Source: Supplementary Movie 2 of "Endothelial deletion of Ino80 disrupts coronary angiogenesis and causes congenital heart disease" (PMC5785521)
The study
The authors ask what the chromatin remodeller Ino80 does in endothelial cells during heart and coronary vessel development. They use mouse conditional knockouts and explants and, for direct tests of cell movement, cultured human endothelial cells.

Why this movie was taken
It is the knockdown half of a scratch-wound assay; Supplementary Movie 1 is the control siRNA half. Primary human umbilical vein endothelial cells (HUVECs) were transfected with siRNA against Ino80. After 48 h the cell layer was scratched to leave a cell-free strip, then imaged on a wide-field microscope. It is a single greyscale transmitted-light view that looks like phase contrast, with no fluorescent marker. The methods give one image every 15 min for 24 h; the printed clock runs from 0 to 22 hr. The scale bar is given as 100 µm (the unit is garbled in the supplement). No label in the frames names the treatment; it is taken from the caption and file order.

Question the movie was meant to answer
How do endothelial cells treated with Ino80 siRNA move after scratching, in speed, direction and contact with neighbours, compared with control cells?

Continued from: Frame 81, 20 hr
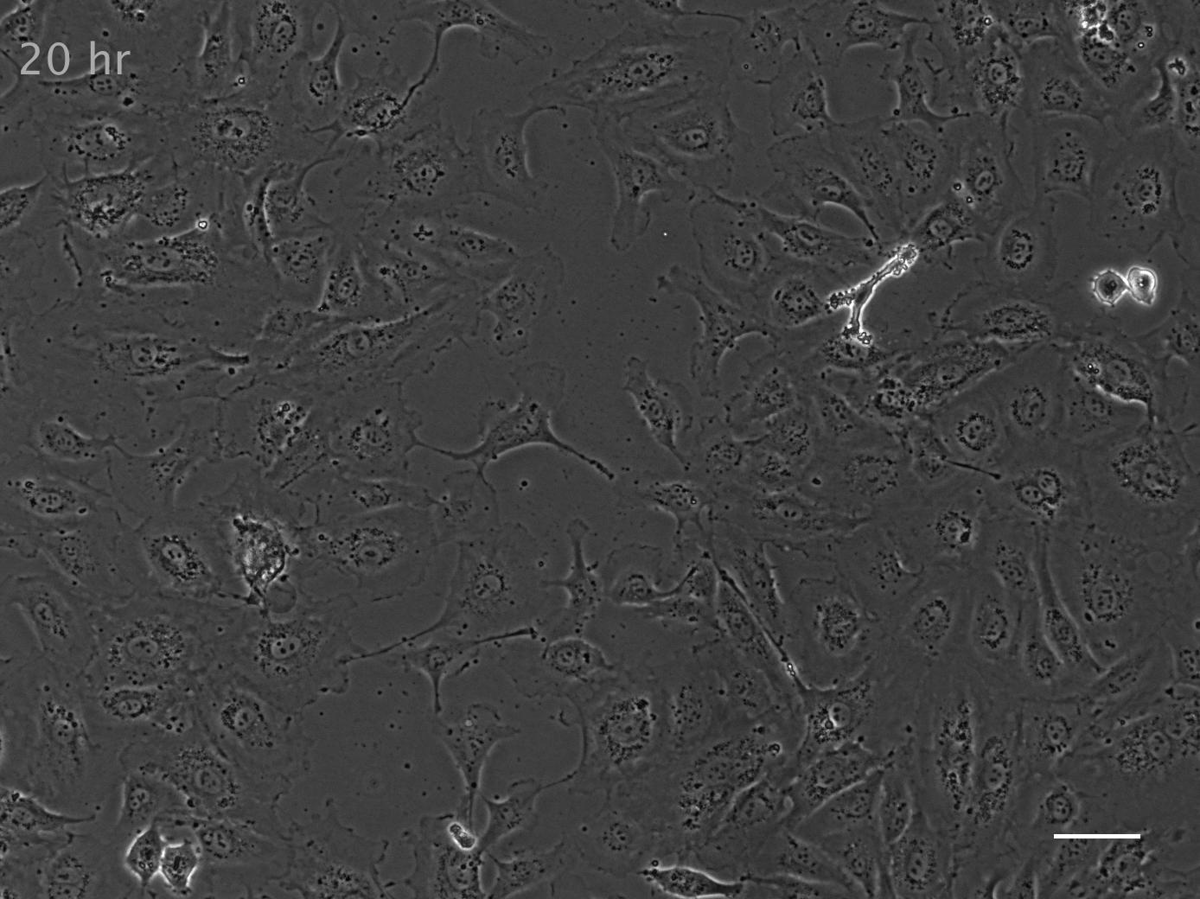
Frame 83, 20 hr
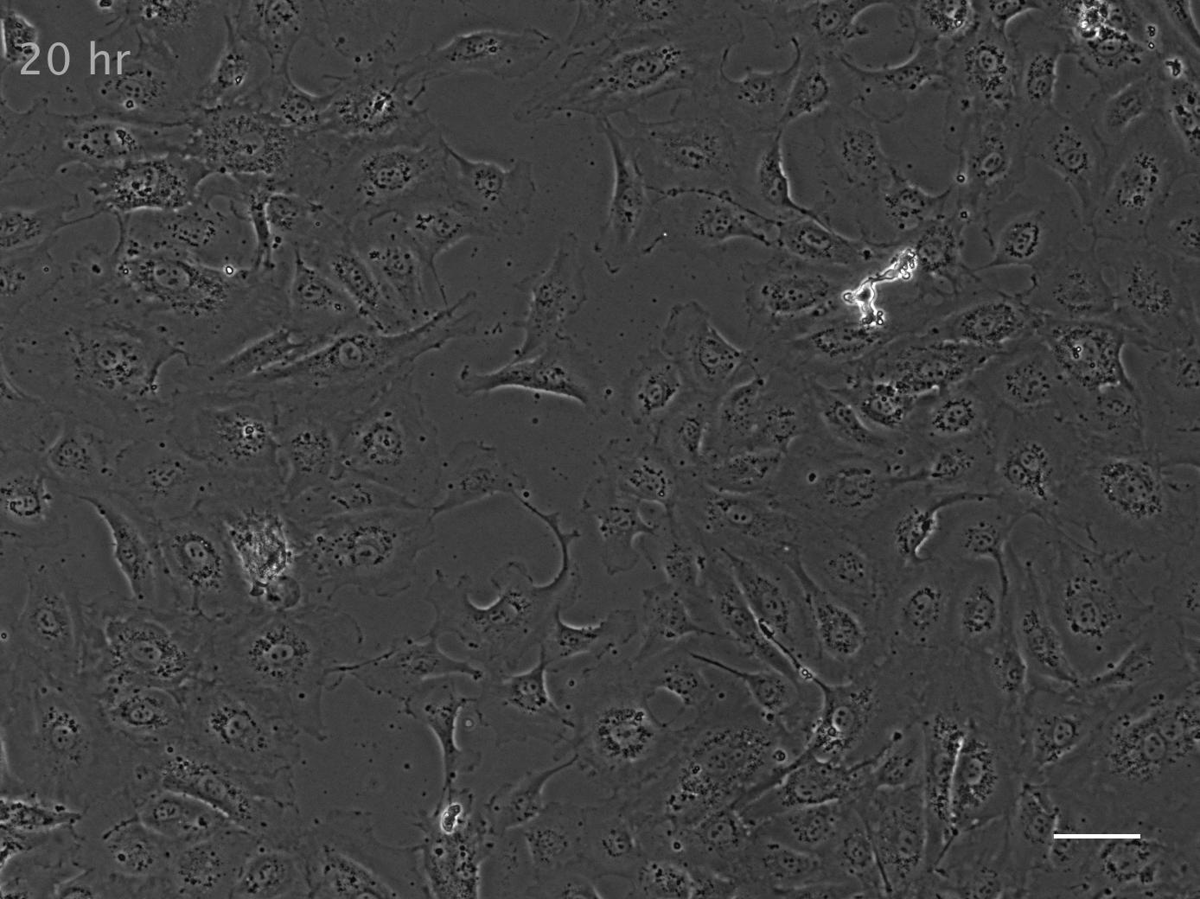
The endothelial cells redirect tension along existing contacts rather than advance, and in the bridging group this reopens a hole. Its broad cell first narrows into a bow, then stretches one long, curved arm that meets or nearly meets a cell of its own sheet. The smooth, concave edge around the enlarged space suggests that myosin contraction pulls between the remaining anchors while the adhesions between them let go. Its branched neighbour loses its upright arm.

Farther along, the arched leader drops both long processes and becomes compact, then regrows as a crescent touching a follower. Its tip is still about 40 µm from the opposite sheet, so it exchanged direction for contact without net gain.

The Y-shaped body draws in its arms and becomes more beaded, which favours apoptosis over reversible retraction. Both bright doublets behind the fronts are replaced by flat cells, so their daughters re-adhere quickly. Ino80 siRNA thus spares protrusion and respreading here; control HUVECs must show whether such loss of direction is unusual.

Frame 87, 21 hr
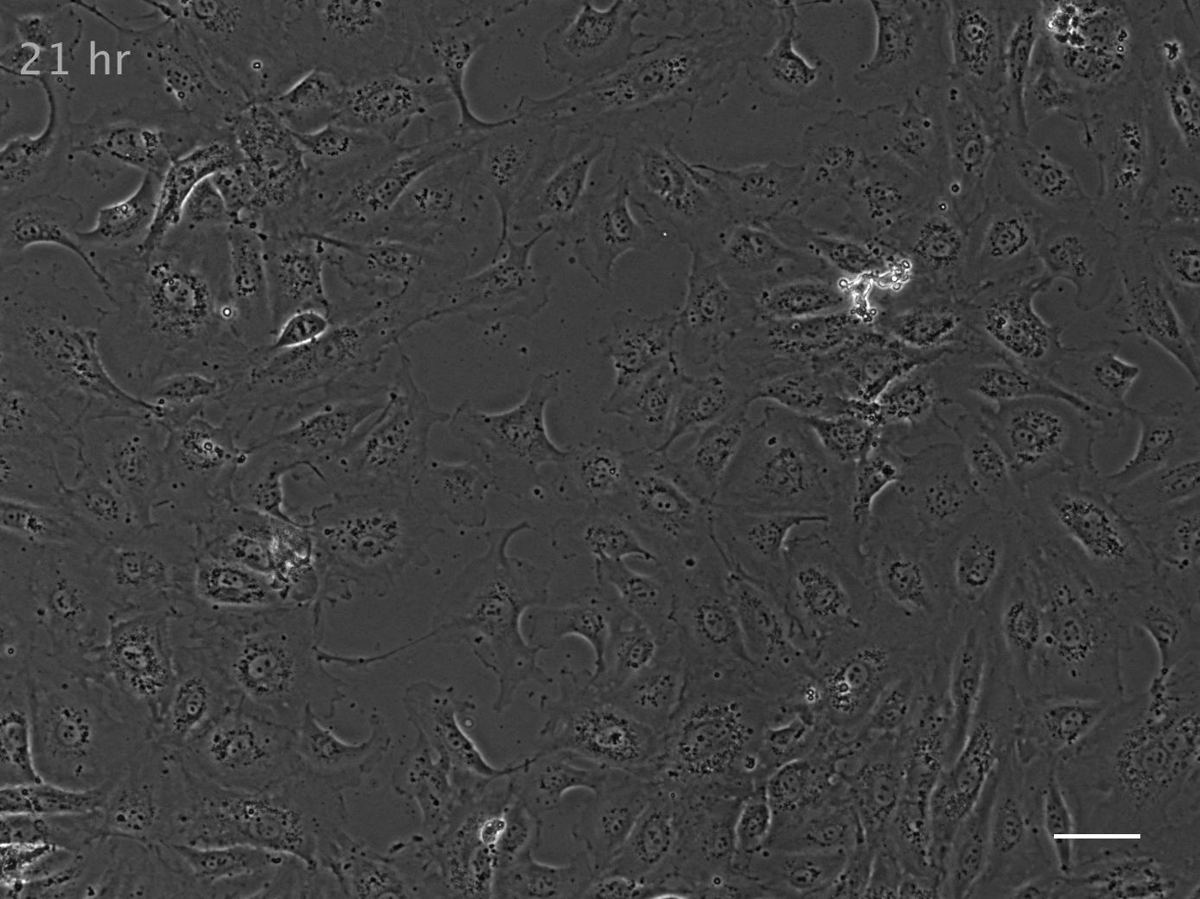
The endothelial cells close more of the gap in this interval, although contacts are still made and pulled thin together. At the upper end, border cells from both sheets advance and end side by side across a stretch that was roughly 80 µm wide. The arched leader, followed by position, stretches across first and ends as a branched cell reaching both sheets, so its earlier detour does lead to contact. Junctions cannot be confirmed in phase contrast. Holes remain on either side of it.

In the bridging group, the curved arm is lost within about 15 min, and a fan-shaped cell later trails a thin process back to its sheet, probably a late-releasing rear adhesion.

Behind the front, a follower with a dark inclusion migrates about 80 µm along the sheet to join a cluster. Its crescent neighbour flattens, yet contracted cells behind the opposite front reopen spaces. One cell there abruptly becomes bright and compact, probably entering mitosis.

The beaded, probably apoptotic body shows no recovery.

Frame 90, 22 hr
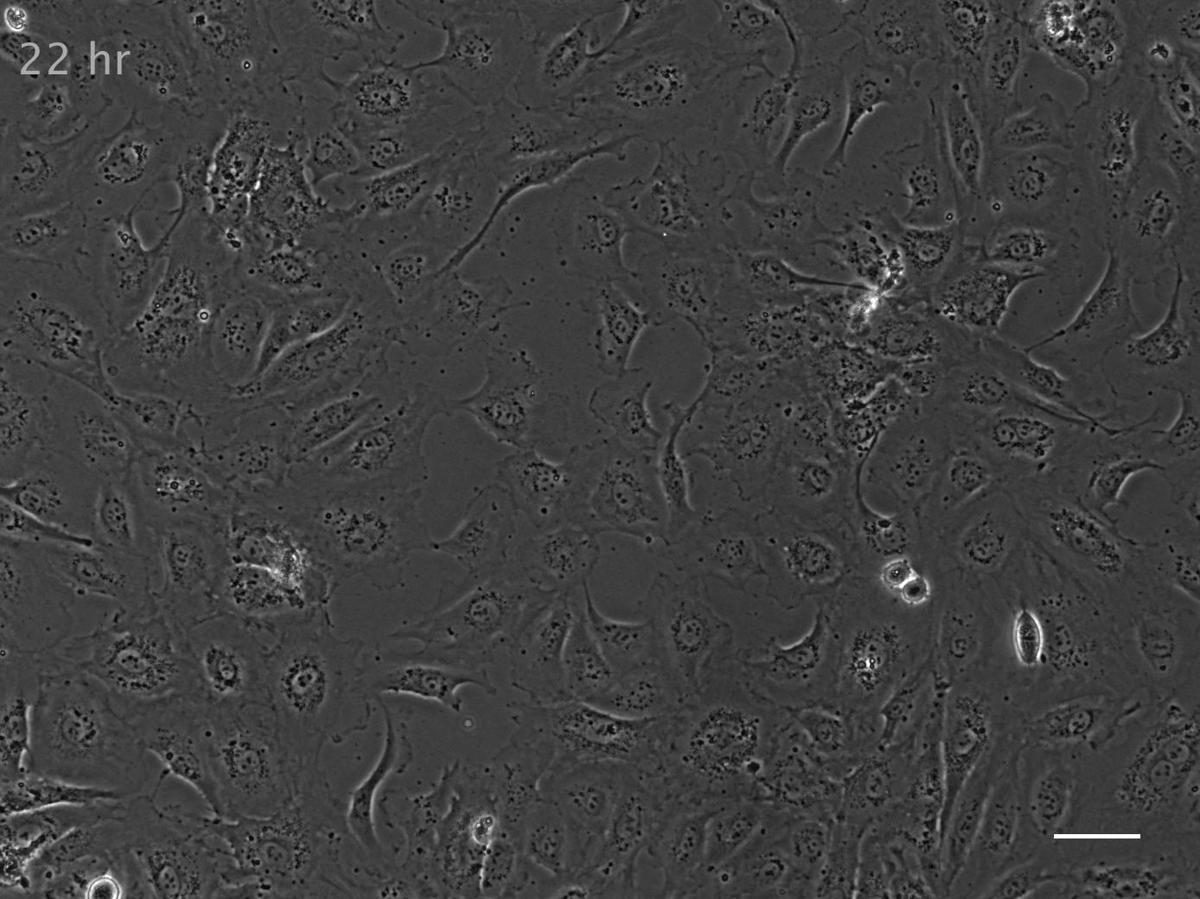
The endothelial cells reach 22 hr with the gap narrowed but still open, because new links keep giving way. The fan-shaped cell in the bridging group loses its long process by mid-interval, its body barely moving. It then spreads a broad front, while a nearby cell ends touching or nearly touching the opposite sheet. Below, another thins into a crescent and reopens space. Higher up, one stretches to roughly 270 µm, obliquely across the gap, so it does reach between the sheets.

Behind the front, the follower with the dark inclusion backs about 50 µm out of its cluster on a long curved tail, probably a late-releasing adhesion.

The bright, compact cell becomes a doublet, then flattens, confirming mitosis. A spread cell rounds into a doublet within about half an hour; a neighbouring spindle brightens, undivided.

The beaded body shrinks while neighbours' processes converge on it, perhaps to clear an apoptotic corpse.

These Ino80 siRNA cells still protrude and divide, but closure is late: control-siRNA sheets had met along much of their length by 11 hr. Whether links break more often is less certain, because control cells also reopen holes after meeting.

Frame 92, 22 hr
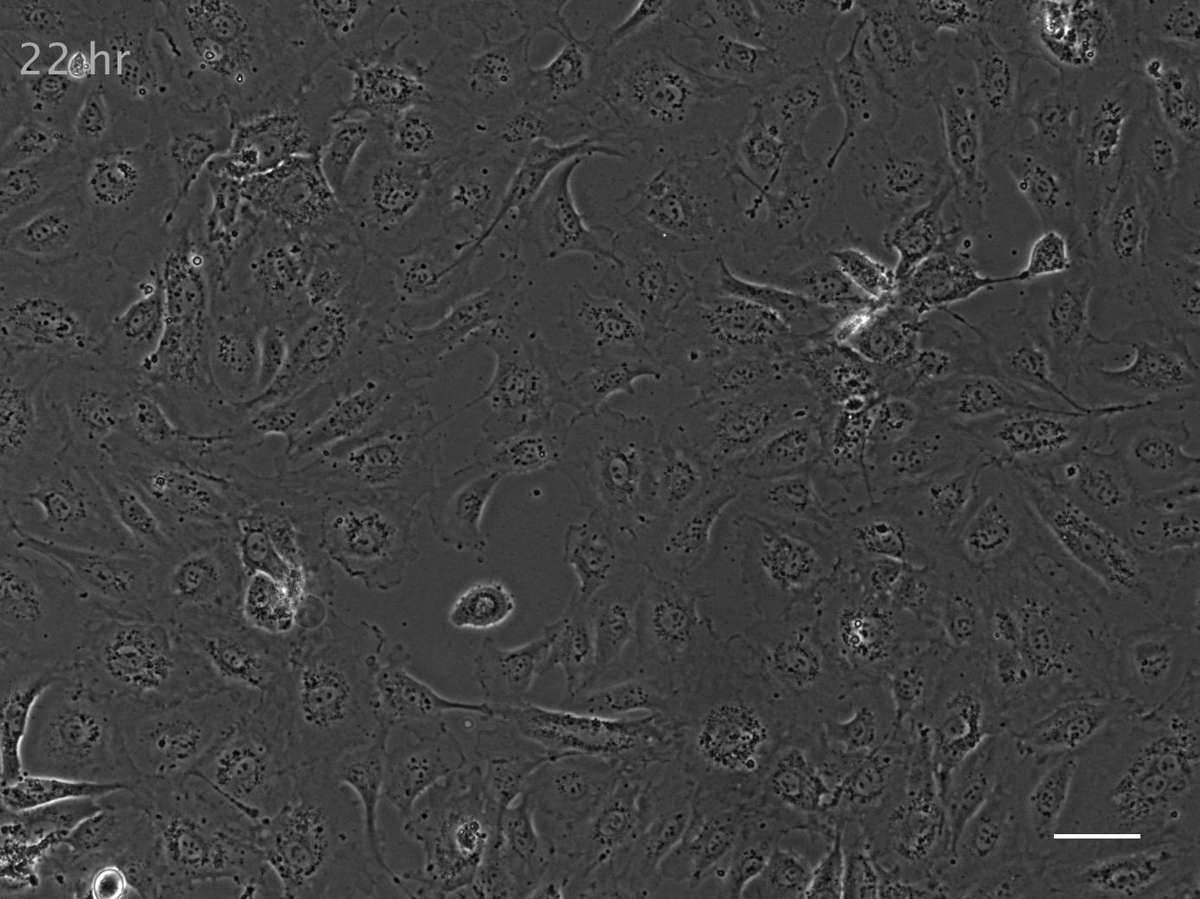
The endothelial cells end the movie nearly joined in places, though holes persist because cells keep contracting out of contact. At the lower end of the gap, one border cell draws out a thin process that meets or nearly meets an elongated cell of the opposite sheet, while the crescent below it respreads at one end on a long tail and the space beside it fills. In the middle, cells from both sides now lie close together. Nearby, however, a spread cell contracts late into a compact oval, leaving open space around it, probably rounding for mitosis.

Behind the front, the follower with the dark inclusion promptly loses its tail without moving far, as expected if a late-releasing adhesion failed. The bright spindle splits and its daughters flatten, as do those of the existing doublet. Another cell contracts on a thin tether.

Ino80 siRNA therefore leaves protrusion, division and re-adhesion intact in many cells, but the sheets join many hours after their control counterparts. The holes still open here are weaker evidence, because the control layer also carries holes at 22 hr.

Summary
HUVECs close a wound by protruding at free edges, gripping matrix, contracting and pulling their rears free, while junctions can coordinate neighbours. In HUVEC scratch assays, VE-cadherin junctions under tension between leaders and followers help guide that collective movement [PMC8110786]. Here a strip about 900 µm wide was nearly cell-free at 0 hr. The cells first re-spread, then advanced steadily: the gap was about 770 µm at 3 hr, 520 µm at 8 hr and 340 µm at 11 hr, so each front averaged about 25 µm per hour. From about 1 hr onward, rounding cells split into daughters that quickly flattened, adding cells throughout. Leaders became crescents, fans or branched shapes, repeatedly losing processes and links, and near 14 hr two lay wholly detached in the gap before rejoining their sheet. A first probable bridge formed around 16 hr, broke up by 19 hr, and further contacts followed. Behind one front, a spread granular cell collapsed within about 15 min near 20 hr and probably died. By 22 hr the sheets were nearly joined, with holes remaining where cells had rounded or contracted. Rac activity, myosin contraction and junction strength are inferred, not imaged.

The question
Largely, for this pair of movies. Speed: control-siRNA fronts averaged about 39 µm per hour over the first 8 hr and met along much of their length by 11 hr, whereas these averaged about 25 µm per hour and first bridged near 16 hr, so closure is delayed. Direction: both fronts go inward overall, but leaders turn, travel along the edge or reverse, as at 3, 11 and 15 hr. In a rough motion estimate over the first 8 hr, about 75% of the front moved inward, against about 85% in control (50% is chance), while local speed was no lower. That suggests the shortfall lies mainly in direction, although the estimate mixes shape change with travel. Contact: thin links, complete detachments and lost bridges recur (14, 16 and 20 hr), and the advancing control fronts look more continuous. Control cells also make concave rears and branched leaders, and reopen holes after meeting, so this is the weakest difference. The authors' caption reports delay, less directionality and fewer contacts in six repeats. Here there is one field per condition, the control sheets start denser, and knockdown is not visible, so density-matched tracking with confirmed knockdown is needed to assign cause.

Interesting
Division is frequent, including among border cells, from about 1 hr to the end; at 16 and 20 hr several cells are rounded or paired. Closure may therefore combine migration with proliferation, and Ino80 loss might alter cell cycling: in other human cells INO80 is needed for efficient replication elongation [PMC4132725] and its depletion has been linked to G2/M arrest [PMC4560432]. I am confident of division, not of an altered rate. Count mitoses in both conditions, pulse with EdU, and repeat the scratch with division blocked.

Neighbours gather around the probable apoptotic cell: it is a beaded Y at 20 hr, and by 22 hr processes converge on its shrunken remains. This could be corpse clearance or simple space filling; confidence is low to moderate. Image annexin V, a caspase reporter and a pH-sensitive engulfment dye.

Long tails and smooth, concave rears precede many openings, while cells often stretch or travel along the wound. Contraction may outpace junctional coupling, with adhesions releasing late. The shapes are clear and occur in control too; what may differ is how often neighbours hold on and keep direction. Image VE-cadherin and paxillin live, lower myosin activity mildly, and vary plating density, in control and knockdown cells.

